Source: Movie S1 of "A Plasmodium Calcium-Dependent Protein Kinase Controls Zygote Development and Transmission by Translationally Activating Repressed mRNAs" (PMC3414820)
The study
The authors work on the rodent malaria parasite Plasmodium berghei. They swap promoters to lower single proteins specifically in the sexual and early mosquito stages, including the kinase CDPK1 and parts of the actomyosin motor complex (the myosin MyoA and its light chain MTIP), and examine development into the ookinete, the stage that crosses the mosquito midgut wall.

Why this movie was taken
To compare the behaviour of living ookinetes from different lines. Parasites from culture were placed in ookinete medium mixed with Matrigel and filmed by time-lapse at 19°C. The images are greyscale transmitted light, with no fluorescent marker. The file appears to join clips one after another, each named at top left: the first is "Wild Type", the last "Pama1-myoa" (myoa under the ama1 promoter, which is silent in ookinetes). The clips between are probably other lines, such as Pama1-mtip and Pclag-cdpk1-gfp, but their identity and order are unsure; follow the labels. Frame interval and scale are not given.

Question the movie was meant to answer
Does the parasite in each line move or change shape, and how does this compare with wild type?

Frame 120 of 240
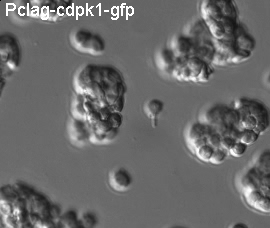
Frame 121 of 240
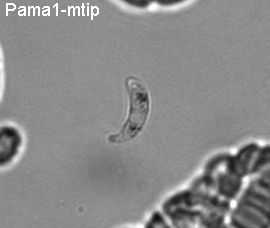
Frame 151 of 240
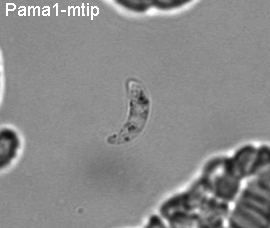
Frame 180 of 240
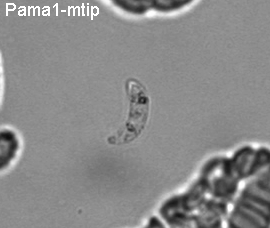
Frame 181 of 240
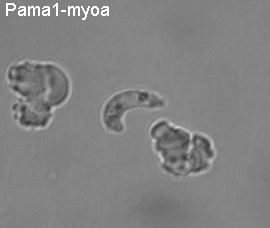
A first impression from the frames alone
The two ends of the MTIP-line ookinete bend in opposite phase. Seen in the sampled frames: when the capped end is curled inward (130, 137, 164, 171) the narrow end is mostly straight, with a slight hook at 137. When the capped end is open (121, 144, 178, 180) the narrow end is hooked. The notes describe each end separately, not this coupling. Inference: a bend may shuttle along the cell, or a twisted crescent may rock back and forth about its long axis, so that each end in turn projects as curved. Rocking would amount to a stalled corkscrew, with rotation attempted but not converted into travel. Established from other work: motile ookinetes in Matrigel glide helically, so leftover rotation is plausible. Only about two cycles are seen.

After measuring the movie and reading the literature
Non-gliding malaria ookinete bends its ends alternately
In the single filmed malaria ookinete depleted of the motor light chain MTIP, the cell stays in place but keeps bending, and when one end curls in the other usually straightens in the same frame.

In 1 of 1 filmed Pama1-mtip ookinete, the two ends tend to bend in opposite phase. No second cell, dead control, inhibitor or 3D view exists here, so cause and generality are untested.

Over all 60 frames the broad, capped end opens and curls while the narrow end hooks and straightens. One curve fitted to the whole outline gave r = -0.80, but that method creates false opposition: synthetic cells with nearly independent ends came out at -0.41. Fitting each half from its own outline gave r = -0.59, and this method returned -0.07 for independent and -0.83 for truly opposed synthetic ends. The value is outside the shift range (-0.39 to +0.48), survives removal of the reader's eight frames, and holds in both halves of the clip (-0.69, -0.74). Two further checks agree: both ends turn the same way in the image (r +0.53), and the narrow tip brightens as the capped end curls (r +0.56). Blood cells do not follow the motion.

Some measurements speak against a strong claim. Tip heights are unrelated. With the slight tilt of the mid-body regressed out, the relation falls to -0.19. That tilt follows the bending closely (r 0.80), so it may belong to the same motion, but the two cannot be separated. There are eight irregular crossings, not two regular cycles.

Of the reader's two explanations, exchange of curvature between the ends fits better: tips move 2-3 px per frame, mid-body points about 1 px, and the alternating part exceeds the common part (SD 28 against 15 degrees). No lag is resolved, so a travelling bend is not shown. Rocking of a twisted crescent is disfavoured because pigment hardly crosses the cell width, but a small roll is possible, and the darkening of the narrow tip as it hooks would suit it.

The myoa cell is not a clear repeat: its bends are small (SD 8 and 7 degrees), with r -0.34 at the edge of its shift range. Wild type was not measured.

The source paper already says both mutants bend and twitch without gliding; Figure 3 shows only lack of displacement, and the supplements add nothing on motion. Bending without travel is also noted in ctrp ookinetes, and stretching in omd ookinetes. What remains new is the alternation, in one cell. Siden-Kiamos 2011 was not read and could describe it. Next: more cells, 3D imaging with a surface mark, and actin or microtubule inhibitors.

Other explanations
(1) Rocking of a twisted crescent (stalled corkscrew): predicts pigment crossing the cell width with the bends. Lateral pigment SD 0.26 px (upper, near the edge, insensitive) and 0.52 px (lower, near the midline) on a half-width of about 9 px; r with the mode 0.16 and 0.08 (detrended lower 0.27, p 0.04). A large roll is disfavoured, a small one is not excluded. For it: the narrow tip darkens as it hooks (r -0.76), possibly a tilt out of focus. No positive control for roll was run. About 0.17. 
(2) Swivel of the mid-body between ends that move independently: the drop to -0.19 after regressing out tilt allows it in part. Against: tilt SD is 4.5 deg against end bends of 19 and 12 deg, and the end directions themselves are correlated (+0.53). About 0.1. 
(3) Passive causes (gel elasticity, cytoplasmic flow, thermal motion): no control separates these from active bending. About 0.15. 
(4) Measurement cross-talk as the whole cause: real in the whole-cell fit, absent in the half-cell fit. About 0.05. 
(5) Drift, focus or display: blood cells do not follow the mode. About 0.03.

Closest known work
Nearest: PMC3414820 (source, opened, passages): the same cell, 'bend and twitch' without gliding. Left as new: only that the two ends alternate, in 1 cell. 
PMC2742896 (opened, passages): ctrp ookinetes lose forward motility, with 'occasional bending' (not shown); different gene, no end analysis. 
PMC6760768 (opened, passages): omd(-) ookinetes stretch in Matrigel without travel, likened to CTRP and CDPK3 mutants; no angles. 
PMC4286792 (opened, passages): 3D helical ookinete tracks, cytochalasin D and IMC1h-KO; cell tracks, not end bending. 
PMC3402405 (opened, passages): helical versus straight gliding and shape changes in moving IMC1h-KO ookinetes; not stationary cells. 
PMC5663884 (opened, passages): MyoA complex; no bending passage; cites Siden-Kiamos et al. 2011 on myosin A depletion, a likely place for a similar description, which the searches did not return and I did not read.

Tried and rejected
Whole-cell fit: collapsed on the mid-body, slid along the tips, then gave -0.80 but is biased negative. Half-cell fit seeded from it: -0.44, replaced by common starts. First myoa fit missed the pointed tip (r -0.61) and was replaced in a check (r -0.34). Tip-height measures showed no convincing relation. Regressing out mid-body tilt left -0.19. No fixed period.

